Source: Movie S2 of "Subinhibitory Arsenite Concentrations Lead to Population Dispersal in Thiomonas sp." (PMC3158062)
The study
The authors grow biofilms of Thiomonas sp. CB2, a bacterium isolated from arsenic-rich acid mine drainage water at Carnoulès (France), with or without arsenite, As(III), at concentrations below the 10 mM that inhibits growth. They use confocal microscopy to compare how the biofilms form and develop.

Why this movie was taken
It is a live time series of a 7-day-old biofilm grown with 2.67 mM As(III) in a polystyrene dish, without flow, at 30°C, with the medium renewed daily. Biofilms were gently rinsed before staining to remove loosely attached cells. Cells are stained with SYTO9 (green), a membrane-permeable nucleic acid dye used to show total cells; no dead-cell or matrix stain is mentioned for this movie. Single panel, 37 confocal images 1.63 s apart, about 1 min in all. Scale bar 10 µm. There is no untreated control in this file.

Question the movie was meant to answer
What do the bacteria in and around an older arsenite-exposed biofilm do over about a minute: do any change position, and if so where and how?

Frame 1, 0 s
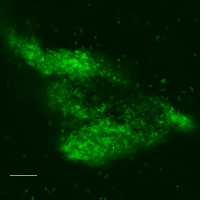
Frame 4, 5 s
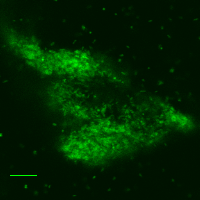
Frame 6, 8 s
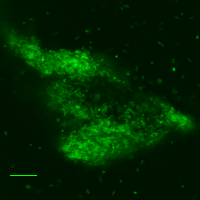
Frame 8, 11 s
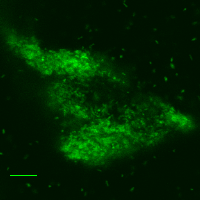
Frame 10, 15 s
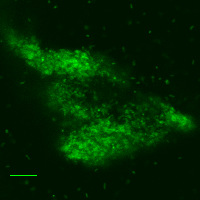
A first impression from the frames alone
Mobility is concentrated on the biofilm's inner side while the outer lobe faces stay locked. The frames show that the fine texture of the dense lobes and their outer outlines persists for the whole minute. Cells along the lower lobe's inner edge and in the interior change outline or focus from image to image. A loose layer would more simply be expected on the outside, where gentle rinsing and liquid contact act. Loosening toward a central space fits the established idea of hollowing before seeding dispersal in other bacteria. Inference: this 7-day colony may have liquefied from within, leaving a persistent shell. Sparse original packing, or a section cutting through a thin region, could look the same.

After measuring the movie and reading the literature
Loose patches line a biofilm's inner hollow
In the one 7-day arsenite-grown biofilm filmed, 384 of the 395 image points where the biofilm's texture clearly changed within a minute lay on the side facing the hollow, mostly in three small patches, while the outer faces stayed fixed.

This 7-day arsenite-grown biofilm appears as two dense lobes joined at the left, a sparse hollow between them, and swimmers throughout the liquid. The first reader placed mobility along the inner side. That is partly right. Everything here rests on one colony, one plane and one minute. No z-stack, matrix stain, longer series or untreated movie exists, so cause and mechanism are untested.

Swimmers make raw variability maps bright in the hollow and outside alike. I therefore compared temporal medians of the two halves, which discard brief crossings. In sparse areas 12.7% of void-side windows lost texture versus 0.1% elsewhere; 384 of 395 changed pixels were inside, and shuffling frames almost abolished the effect. It survived a threshold sweep and joint matching for brightness and texture (12.1% versus 0.2%). Adding up to three times real swimmer traffic to the movie produced at most 3.7% in sparse areas outside the hollow, so swimmers contribute but do not suffice. Shifts of 0.74 um at the rim would be detected, smaller ones mostly not.

The inner edge is not uniformly loose. Change sits mainly in three patches of about 22, 15 and 7 um2. Outside the first and the sparse right-hand part, moderately bright void-facing areas are as fixed as the outer faces; dim ones still change a little more, 7% versus 2%. A faint wider loosening therefore cannot be excluded. Some unfiltered comparisons ran the other way, with outer areas flickering more.

The largest patch slowly changes shape at steady brightness, its correlation falling from 0.91 to 0.36 over 52 s. Patches change at different times, and change accumulates with separation. Attached cells or clumps being pivoted or jostled fit this better than passing swimmers, but tethering is inferred.

Liquefaction from within cannot be decided. The hollow is not a closed shell in this plane: a dim gap opens at the right, where swimmers are densest. Movie S1 repeats swimmers in a void with a fixed wall, but not the large loose patches (0 of 1).

The paper reports motile cells inside and leaving voids, and its five figures do not map wall mobility. A fixed wall around a matrix-poor cavity of swimmers is established in P. aeruginosa; V. cholerae dispersal starts at the outside. What remains is a detail: loosening here is mainly focal. I favour weakly held material beside a swimmer-filled notch (about 55%) over inside-out liquefaction (about 20%). Fast z-stacks with matrix stain over hours, with and without As(III), would decide.

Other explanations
1. Liquefaction from inside leaving a shell (about 20%). For: change is on the void side even after matching, slightly lower persistence extends more widely there, the paper reports lysis-made voids, and P. aeruginosa has such cavities. Against: most of the moderately bright inner edge is locked; the accumulating change over one minute is ordinary drift of pattern and does not show loss of cohesion over days; the hollow is not a closed shell in this plane (gap at about x132-148, median 23-28 versus 18-19 background).

2. Motile cells trapped in small wall pockets (about 13%). For: the first patch goes from a compact form to a ring round a dark hole. Against: cells cannot be followed at 1.63 s.

3. Swimmers crossing a static wall (about 8% as a full account). Tested in a check by adding real swimmer signal from the liquid to the movie: sparse areas outside the inner polygon rose to only 0.3%, 1.9% and 3.7% changed at one, two and three times that traffic, versus 12.7% observed inside. Against my reading: this shows swimmers can supply some of the effect, and can account for slightly lower medians (0.990 to 0.985).

4. Drift, focus change, bleaching, noise (about 4%): stable outer texture and brightness and shuffles argue against.

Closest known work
Nearest: PMC2654510 (opened, passages): P. aeruginosa microcolonies with an immobile, Psl-rich wall around a Psl-free cavity of swimming cells, with dead cells and eDNA. Same: fixed wall, mobile centre. Left as new: discrete, slowly changing patches on the void side of an otherwise fixed biofilm, in one Thiomonas colony; not described in the passages read.

PMC3158062, the source (opened): swimmers in and leaving voids; no map of wall looseness.

PMC11627390 (opened, passages): V. cholerae dispersal starts at the periphery, with regional heterogeneity in cell motions. Local heterogeneity is shared, location opposite, timescale hours.

PMC13584717 (opened, passages): P. aeruginosa induced dispersion starts at the edge; fliC expression is high at central voids. Gene expression, not motion.

PMC5481541 (opened, passages): Thiomonas CB2 biofilm and motility under As(III). CB2 makes a flagellum in liquid but showed no soft-agar motility; no cell-motion map in the passages read.

PMC9273218 (abstract only): swimmer trajectories in biofilm matrix.

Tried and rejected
Raw variance and CV maps: dominated by swimmers and brightness-linked noise. First rim comparison: its inner mask missed most of the lower inner edge and mixed in swimmers. Spot persistence: 7 of 25 inner versus 0 of 22 other spots unstable at brightness 45-65, but no clear difference at 65-90 (1 of 11 versus 1 of 41). Streaming out of the mouth: detections fall from 4.9 near (x142,y85) to 1.4 per 1000 px per frame at 45-60 px, rise again to 1.9 at 60-90, with a flat count over time; exit and gathering in the notch both fit. The inner polygon was drawn after viewing the data; the persistence map covers the whole biofilm and finds the patches without it.

